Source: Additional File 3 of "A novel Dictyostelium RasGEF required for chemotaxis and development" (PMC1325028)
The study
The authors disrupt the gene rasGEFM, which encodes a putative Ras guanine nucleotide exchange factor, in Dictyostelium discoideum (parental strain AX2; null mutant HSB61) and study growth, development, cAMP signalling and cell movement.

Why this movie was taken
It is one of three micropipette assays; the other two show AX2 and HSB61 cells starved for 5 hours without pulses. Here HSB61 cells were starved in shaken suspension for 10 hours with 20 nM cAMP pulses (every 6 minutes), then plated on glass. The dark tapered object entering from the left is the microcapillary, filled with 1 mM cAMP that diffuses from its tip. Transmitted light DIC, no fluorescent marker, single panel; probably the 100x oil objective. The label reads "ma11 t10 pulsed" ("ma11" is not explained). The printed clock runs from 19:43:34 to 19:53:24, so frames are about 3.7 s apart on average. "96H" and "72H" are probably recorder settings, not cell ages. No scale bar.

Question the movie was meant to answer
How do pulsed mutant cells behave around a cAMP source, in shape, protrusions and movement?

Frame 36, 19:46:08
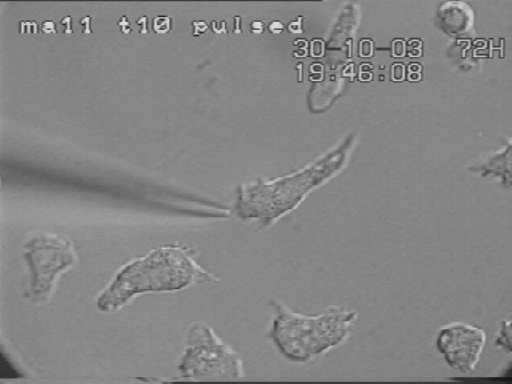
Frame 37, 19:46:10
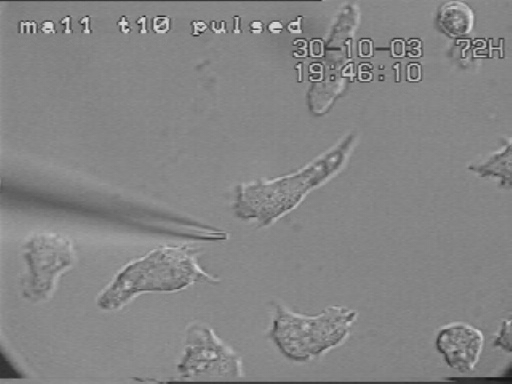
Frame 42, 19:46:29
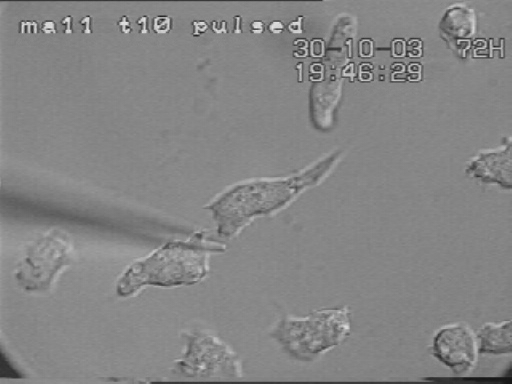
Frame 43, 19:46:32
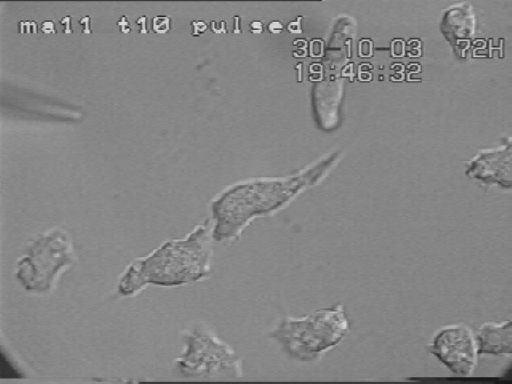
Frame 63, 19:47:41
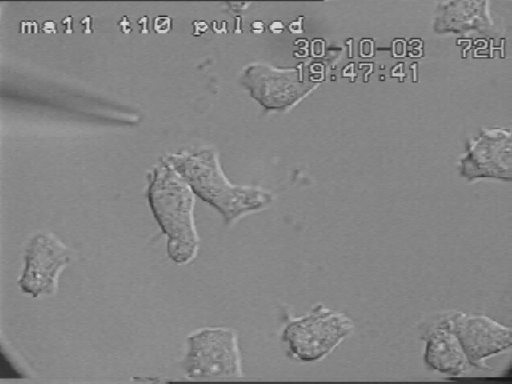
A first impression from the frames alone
Temporary rounding appears to cluster in two episodes about five minutes apart, in cells that do not touch. Seen: between about 19:46:08 and 19:47:13 the two-horned cell swells a smooth bulge and rounds, the far corner cell is round, and one lower cell becomes compact. All spread again afterwards. Between about 19:51:31 and 19:52:18 the same formerly two-horned cell becomes smooth and domed, and the compact cell rounds to a dome; both then re-form ruffled fronts. The notes treat these as separate pauses. Established: cAMP stimulation can make Dictyostelium cells briefly round up ('cringe'), and pulsed cells can relay cAMP with a period of several minutes; these cells were pulsed every 6 minutes. Inference: a shared endogenous cAMP wave, still running near the entrained period on top of the capillary gradient, could round distant cells together and explain the changing responsiveness. Tip moves precede parts of both episodes and are the main rival. The corner cell was already round just before the 19:46:10 move, which fits that rival poorly. Two episodes and few cells make this weak.

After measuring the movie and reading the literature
One cell rounds twice; no shared wave shown
One amoeba clearly rounds up and re-spreads twice about five minutes apart, but its neighbours round at other times, only slightly, or not at all, so the movie does not show a shared chemical wave.

The decisive tests, a cAMP sensor or a mutant without adenylyl cyclase A, cannot be run here; the synchrony test could, and came out against the claim. Starving Dictyostelium cells can contract briefly when cAMP rises, and relaying cells do so in rhythm (established). The first reader saw two bouts of rounding in cells that did not touch and proposed a residual wave.

One cell is striking. The two-horned cell swells a smooth dome, retracts to a compact shape and re-spreads, twice: its area falls 36% to a minimum at frame 54 and 24% to a minimum at frame 141, about 305 s apart. It is the only one of four fully traced cells to fall 20% or more; the rest fall 10-13%, as control cells also do. The second domed cell, at frames 133-143, is one of these, visible by its brightness but not by its area.

Clustering fails. The corner cell is spherical at frames 35-38 and re-spreading by 43-46, just as the two-horned cell bulges. In the second bout the lower-right cell enlarges, the left cell elongates and the ragged cell stays spread. Other cells dome between bouts. None of four partners correlates with the two-horned cell beyond chance; the best gives r=0.61, p=0.06. Two are edge-cut and tracks are short, so power is low.

Tip moves partly fit. Both contractions begin about 11-45 s after the tip came nearer, but the first approach was small, other cells received comparable or larger approaches without clear rounding, and some rounded before the move. In the unpulsed mutant movie one cell rounds by 27-30% while the tip stays within about 10 px. So, in at least that cell, rounding occurred without pulsing or an evident tip move. I infer individual contractions, some perhaps provoked by the tip; cause is untested.

The paper weakens the wave further: reduced cAMP response, no spontaneous light-scattering oscillations, no streaming. Near-normal total cAMP at 6-9 h of pulsing means relay is not excluded. Its large cGMP response would suit strong contraction. Figure 13 and the passages read do not report the rounding. The nearest paper opened tested collective shape oscillations and found no matching rounding.

Verdict: one cell's two events are confirmed, shared episodes are not. Ordinary, low interest.

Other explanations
1) Shared endogenous cAMP wave near the pulse period: about 7%. For: one interval of about 305 s in W; W-LR2 overlap (r=0.61, p=0.06, best of four pairs); total cAMP in pulsed mutant reaches near wild-type values at 6-9 h (Fig. 7B). Against: 0 of 4 pairs significant, corner cell recovers as W contracts; at 10 h the plotted mutant value is about 11 against about 20 (Fig. 7B); cAMP response is very small at 5 h (Fig. 8A) and only slightly higher at 9 h (text, data not shown); no spontaneous light-scattering oscillations and no streaming. The decisive test, an adenylyl cyclase A null or a cAMP sensor, cannot be run here.
2) All rounding from tip moves: about 12%. Against: corner cell and tip-cluster domes (frames 108-115) precede the moves; mutant cell rounds with a still tip.
3) Focus or display artefact: about 3% for W. A focus change at frames 18-26 does not coincide; W's outline shrinks while neighbours keep texture.
4) Detachment, pre-division rounding or contact: possible for the corner cell and cluster cells, about 3% for W.

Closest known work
Nearest: PMC3547869 (opened by passage): collective oscillations of starving Dictyostelium at several minutes' period, citing the 5-6 min cAMP cycle and 'cringing'. Same: shape change tied to shared cAMP rhythm was tested. Differs: populations on electrodes, no capillary, no rasGEFM mutant; they found only faint circularity oscillation and no rounding matching it. PMC3795335 (opened by passage): dark-field shape oscillations of about 5 min in aggregation fields. PMC1368985 (opened by passage): 'cringe' as the actin response to cAMP; its rounding is drug-induced. Not opened, openings only: PMC4938087, PMC6478855 (synchronised cAMP waves). Left as new: only that one pulsed rasGEFM-null cell rounded twice in this movie, which is a detail and not a new phenomenon.

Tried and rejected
Outline tracing by local contrast; first tracker failed, seeds corrected, retraced. Circularity was too noisy from spiky outlines. The fused lower-right pair before frame 114, tip-cluster cells and top-centre cell could not be segmented and were judged by eye. The tip position before frame 116 is hidden by cells, so that distance is approximate. A simple patch correlation at the sister movie's tip varied (0.59-1.0) because cells cross it; template matching then showed apparent shifts of up to 9 px, mostly 0-3. Rejected as complete explanations: a tip-only account and a shared wave.

